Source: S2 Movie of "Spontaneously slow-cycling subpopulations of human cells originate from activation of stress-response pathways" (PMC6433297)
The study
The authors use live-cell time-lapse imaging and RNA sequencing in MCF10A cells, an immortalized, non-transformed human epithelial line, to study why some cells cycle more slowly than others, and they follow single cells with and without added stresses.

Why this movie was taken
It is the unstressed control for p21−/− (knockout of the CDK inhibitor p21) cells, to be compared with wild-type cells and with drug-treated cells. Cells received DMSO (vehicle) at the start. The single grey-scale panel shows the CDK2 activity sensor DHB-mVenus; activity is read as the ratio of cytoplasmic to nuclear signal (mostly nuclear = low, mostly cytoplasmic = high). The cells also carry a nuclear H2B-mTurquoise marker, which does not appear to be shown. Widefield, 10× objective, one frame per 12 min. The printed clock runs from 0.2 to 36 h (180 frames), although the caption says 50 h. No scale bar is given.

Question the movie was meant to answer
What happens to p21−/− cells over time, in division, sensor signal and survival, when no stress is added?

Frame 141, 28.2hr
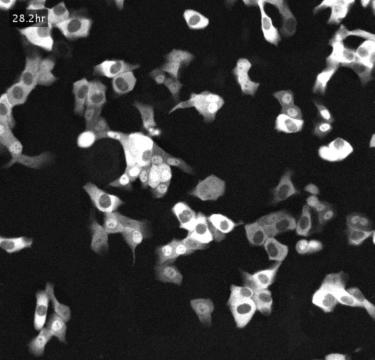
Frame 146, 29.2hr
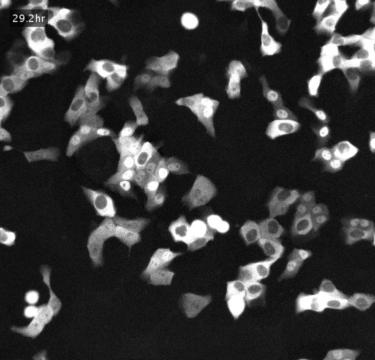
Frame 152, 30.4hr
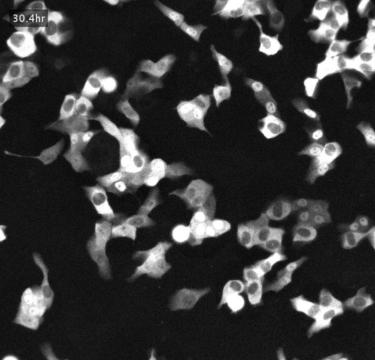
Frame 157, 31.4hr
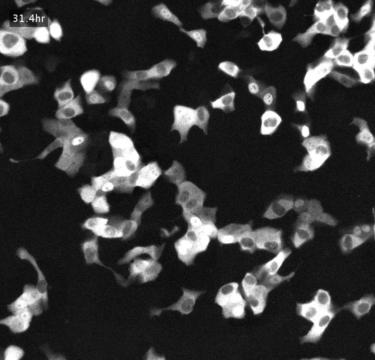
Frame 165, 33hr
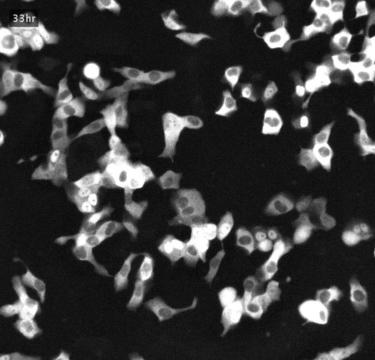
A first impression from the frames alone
Very long CDK2-low pauses without p21 gather in one neighbourhood. Seen: from about 28 h a tight right-hand group holds several sensor-filled nuclei, four of them close together at 29.2-29.8 h. Many bright nuclei remain there at 34.6-36 h while some neighbours reach exclusion. One born at 27.2 h stays low almost nine hours. In RPE1 cells p21 loss nearly abolishes arrest after mitosis (PMC5364389). Inference: gathering in space could reflect inheritance in a family or a local brake such as crowding acting through p27. New births entering the group could mimic persistence.

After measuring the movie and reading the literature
Clustered low-CDK2 nuclei are mostly newly divided cells
In one patch of human cells lacking p21 that looked stuck in a long pause, 12 of the 14 low-CDK2 nuclei listed near the end had been born in the previous three or so hours, and only one pair of sisters (2 of 14) had stayed low for about seven to nine hours.

Not tested: whether pause length follows kinship or neighbourhood (one long pair only), local density, and any inhibitor (p27 is not imaged). Cause therefore stays open.

After mitosis the CDK2 sensor fills the nucleus of daughters for some hours and then leaves as CDK2 activity builds. A snapshot of a group whose members have just divided shows several bright nuclei whether or not any is paused. The question is whether the bright nuclei are the same cells over time.

Mostly they are not. At frame 174, 12 of 14 low or filled daughters listed in the right-hand area come from six divisions between about 31.4 and 34 h and are 0.8-3.2 h old (births read by eye; ages). One may be an older overlapping nucleus, so at least 11 of 14. The earlier quartet at 29.2-29.8 h is two pairs, born at about 24.8 h and 28.2 h. Both nuclei of the older pair go from filled to excluded by about 34 h. The younger pair, and a brighter pair born at 27.4 h, look near-even later, but my peak-refined ratio does not confirm this for three of those four nuclei, so their exit is unproven.

Evidence that goes the other way: low nuclei do gather beyond chance in a hand-marked, unblinded test at frame 174, even without sisters; at frame 147 without sisters the excess depends on radius (p = 0.13 at 45 px, 0.004 at 70 px). At frame 174 the ages show these are mainly newborns, so locally timed mitoses, perhaps of relatives, are the likelier reading (inference). Transient groups also occur elsewhere in this movie and in wild-type cells (by eye).

The exception is one pair at the right edge, 2 of 14, born at about 26.8-27.2 h. Both sisters stay nuclear-enriched for 7-8.5 h, fading, and are not excluded at the end. The nine-hour claim is nearly right for this pair, not for the group. A bright neighbour contaminates the ring, and my ratio is not calibrated to the paper's 0.5 cut.

The text says p21 knockout eliminates the CDK2low group, but Fig 4B,C plots roughly 5% p21-null daughters that are not CDK2inc. In RPE1, p21 loss nearly removes arrest yet leaves G1 length unchanged, and sister similarity in cycle length is established. One slow pair fits this. The clustered-pause interpretation is not supported.

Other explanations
1) Persistent clustered pause: predicts the same nuclei stay low. Against: 12 of 14 are new. For: D, 2 of 14; B not measured to exit. About 0.05.
2) Local brake such as crowding acting through p27: not tested. Weak evidence against: excluded cells that then divide lie directly beside low ones. Clustering beyond sisters would fit it, but also fits timed local mitoses. About 0.06.
3) Inherited maternal factor shared by the D sisters: both long, fits known sister similarity, but n = 1 pair. About 0.4 for D alone, untested.
4) D is not a true low pause by the paper's cut (activity 0.5, N/C about 2): on my median ring D1 leaves low near frame 153 and D2 near 164-166. However, on the same peak-refined ring both A nuclei (2.24, 2.40 at 3 h), B1 (2.37) and C also read near or above 2 at about 3 h, far more than the paper's ~5%, so my ratio is not calibrated to theirs. About 0.35.
5) Image artefact (saturation, splice): none found that touches the dim group. About 0.01.

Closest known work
Nearest: PMC6433297 (source, opened): same cells; plots the post-mitotic dip and the rare emerge/low fraction in p21-/- (Fig 4B,C). Left as new: only that one such slow case involves both sisters (n = 1 pair), which is anecdotal.
PMC5364389 (opened in passages): RPE1 p21KO 1/172 arrest after mitosis; G1 length unchanged by p21 loss. Differs: RPE1, no spatial grouping.
PMC7018508 (opened in passages): cycle lengths alike in sisters and cousins, not due to spatial inhomogeneity. Differs: neuroblastoma and mouse ES cells, no CDK2 sensor.
PMC5608403 (opened in passages): p27 relatively invariant over the cycle in the cell types examined.

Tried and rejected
Automated blob detection marked cell edges and gaps (88 low, 147 excluded); its clustering result (no excess, p 0.20-0.99) is discarded as invalid, not used as support. Peak-refined ratios are biased upwards (A1 excluded at 172 reads 1.11 against 0.79 unrefined) and disagree with my by-eye exits for B and C1. The hand-marked test is unblinded and incomplete, and pools all low nuclei whatever their age, so it does not test clustering of long pauses. That test was not possible with one long pair.

